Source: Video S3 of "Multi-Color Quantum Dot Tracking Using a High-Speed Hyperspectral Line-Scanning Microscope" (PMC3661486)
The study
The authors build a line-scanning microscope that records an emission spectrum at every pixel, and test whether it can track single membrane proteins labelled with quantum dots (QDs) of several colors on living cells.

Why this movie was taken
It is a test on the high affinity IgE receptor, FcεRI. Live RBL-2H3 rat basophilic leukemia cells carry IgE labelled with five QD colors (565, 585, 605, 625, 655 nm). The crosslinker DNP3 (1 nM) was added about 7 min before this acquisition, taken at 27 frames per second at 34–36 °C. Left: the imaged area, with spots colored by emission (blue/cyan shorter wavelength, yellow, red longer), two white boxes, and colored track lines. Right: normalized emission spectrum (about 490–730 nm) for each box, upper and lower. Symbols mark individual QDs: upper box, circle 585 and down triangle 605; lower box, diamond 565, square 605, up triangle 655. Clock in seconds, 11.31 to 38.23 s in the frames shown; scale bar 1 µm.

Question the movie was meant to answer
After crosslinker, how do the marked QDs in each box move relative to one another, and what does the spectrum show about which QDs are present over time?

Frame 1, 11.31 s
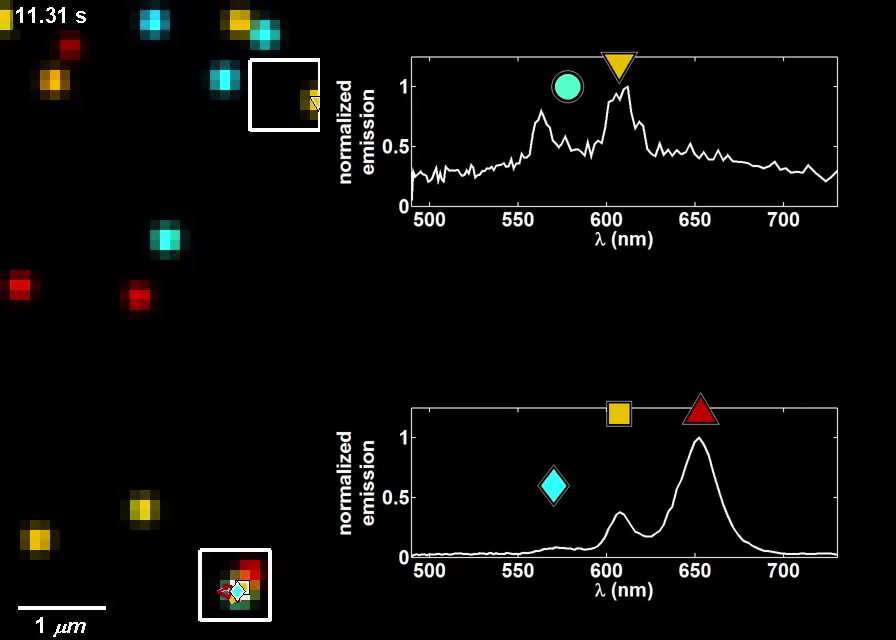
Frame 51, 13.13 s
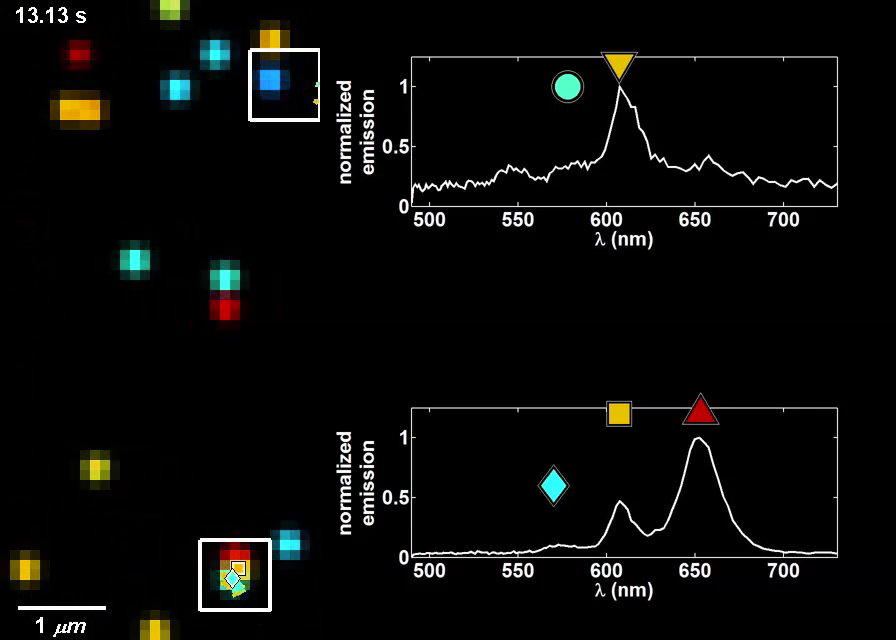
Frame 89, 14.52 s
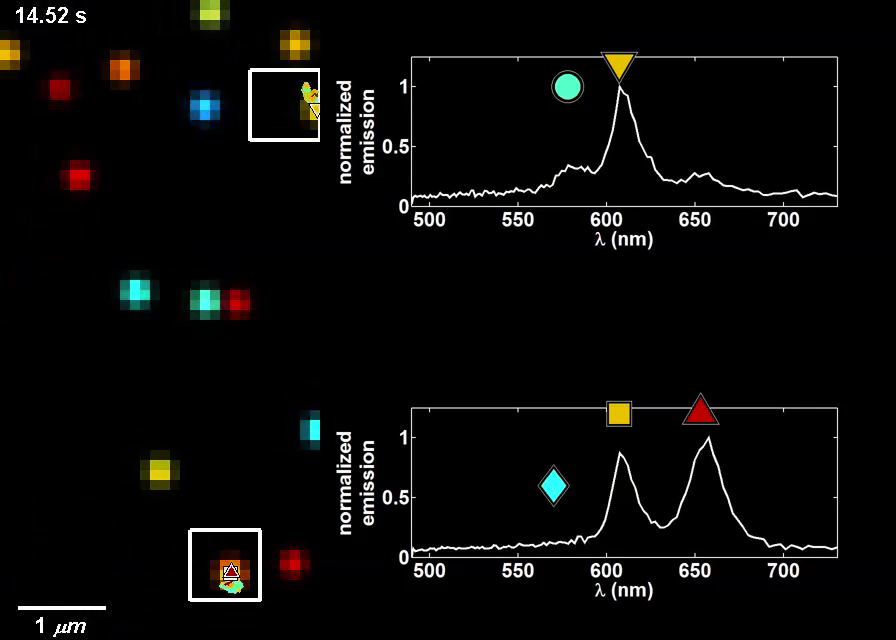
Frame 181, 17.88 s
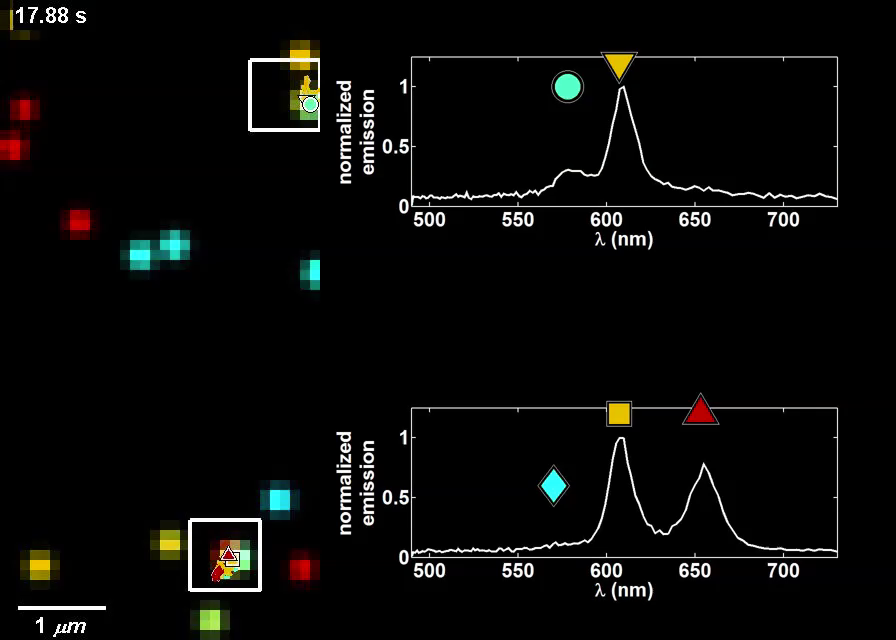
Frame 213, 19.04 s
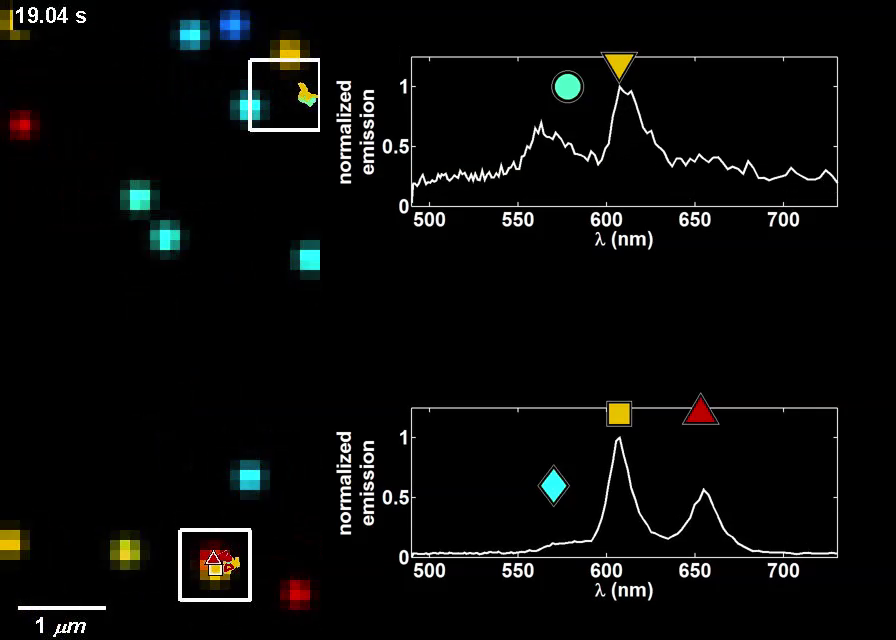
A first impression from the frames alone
A receptor-free band seems to split the membrane into an upper and a lower population for 27 s. Seen: in all the sampled whole-field images, none of the visible QDs lies in a strip about 0.6 µm wide, and the roughly 1.2 µm around it is only rarely entered. Mid-field 565- and 655-like receptors approach from above (for example near 33.6-34.4 s) and 605- and 565-like receptors approach from below (13.6, 16.7, 21.2, 34.2 s), but no sampled image shows one inside. Both sides hold several QD colours, so a label effect is unlikely. Inference: with about ten receptors spread over a field about 7 µm tall, and free receptors moving tenths of a µm in well under a second, some should have entered by chance. An actin bundle, a membrane fold or ridge, or an adhesion zone could exclude them or lift the membrane out of focus. Established: cortical actin can restrict FcεRI diffusion. The notes do not mention this gap; it was found after the fact from a subset of images.

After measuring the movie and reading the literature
Receptors on a mast cell avoid one strip
In one 27-second recording of one mast cell, labelled IgE receptors almost never entered a curved strip of surface about 0.7 micrometre wide, but whether they are turned back by a structure, hidden from view, or simply too few and slow to enter is not settled.

What made this strip could not be tested: the cell has no actin or height channel, and the recording is a single one. What can be tested is whether the strip is there and whether luck explains it.

It is there. A curved patch about 0.7 µm thick stays without rendered signal for the whole movie. Only 8 of 4,587 receptor positions lie in its central four rows, and 0 of 135 tracks are seen to cross. It is not absolute: isolated spots appear in or at its margin in four frames, including frame 633, which the first reader was shown.

Luck is an unlikely but live explanation. Starting from the real positions with the measured mobility, simulated receptors enter far more often (53 positions against 2), as do flipped or swapped copies of the real tracks (39 against 2). But when the emptiest strip is sought anywhere, the odds are about 1 in 100, and about 1 in 10 if mobility is halved. The missing crossings mean little, since 28% of surrogates also show none. Many tracks are fragments of the same dots, so these odds flatter the finding.

Behaviour at the margin leans towards turning back. Average steps point away on both sides, with no such bias in control zones, but this is 13 of 18 tracks, and 5 move the other way. Receptors near the strip do not go missing more often than elsewhere (40 of 248), which disfavours an out-of-focus strip. That test assumed a blinking rate, and I did not simulate how hidden entries would distort the steps, so unseen entry is not excluded.

Instrument faults are unlikely. A second mast cell with the same geometry has near-normal counts in these rows, and dots on glass are detected there. That cell has no comparable band, though it does show smaller voids after crosslinker. In the actin movie, receptors were not depleted over bright actin, which counts against a simple actin bundle, with colour bleed as a caveat. The uneven surface in Figure S15 keeps a fold or groove possible.

The authors already draw the gap: the floor projection of Figure 5A is blank at the same place, without comment. Actin fences that confine membrane proteins are known, and the source reports corralling of this receptor in another cell. What remains new is small: one strip, in one cell, emptier than its own tracks predict, cause unknown.

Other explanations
1) Chance under-sampling by few, slow, confined receptors (about 30%). For: about 12 spots per image, median D 0.032 µm2/s, repeated fragments of the same QDs, a second void in the same field, patchy voids in S5 after crosslinker; scanned P about 0.1 at half D. Against: the conditioned nulls at measured mobility. 
2) Strip outside the confocal slice, receptors enter unseen (about 23%). For: slit-confocal sectioning and uneven RBL surface in Figure S15; censoring alone can make visible steps near the margin point away. Against: simulation of an invisible strip predicts 0.27 (0.21-0.34) missing next frame near the patch, observed 0.16 (40/248). The simulation assumed 20% blinking; at the 16% local baseline the contrast shrinks, so disfavoured, not excluded. Brightness is saturated and cannot test focus. 
3) Dead or dim line-scan rows (<2%). Against: line stated to be uniform along this axis; S5 rows 36-43 hold 0.68-0.94 of the mean before and 0.61-1.03 after crosslinker; S1 glass has markers at that position. 
4) Rendering filter or undecoded frames (about 3%): only filtered localizations are used for tracks; against: Figure 5A, drawn by the authors, keeps the gap. 
5) Actin bundle in particular: S4 QDs sit at mean actin rank 0.58, 32% in the brightest fifth (1,301 positions, one cell; colour bleed may inflate this). No exclusion seen.

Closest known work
Nearest opened: PMC3661486 (source, passages and Figure 5): the same gap is plotted but undiscussed, and actin corralling of QD-IgE-FcεRI is reported in another cell. PMC5500227 (opened, passages): Kv channels transiently confined by permeable actin fences with actin imaged; same barrier idea, different protein and cell, actin seen. PMC7344305 (opened, passages): ErbB2 differs between actin-rich ruffles and actin-low areas in fixed cells; homodimers lie in actin-rich areas, the opposite sign. PMC6663088 (abstract only): membrane curvature and FcεRI in RBL cells. Andrews 2008 (PMC3712652): tried, not available; title known as a citation in PMC5500227; content not checked. Left as new: only the measurement that this one strip is emptier than its tracks predict; no mechanism.

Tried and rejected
Crossing count as a test: uninformative. Random-start null: P<0.001 but fragments repeat the same QDs, so not relied on. Spot brightness as focus measure: saturated. Detector-row artefact: rejected with S5 and S1. Actin exclusion in S4: not found. Drift of band edges: extremes rest on few spots; no clear trend.

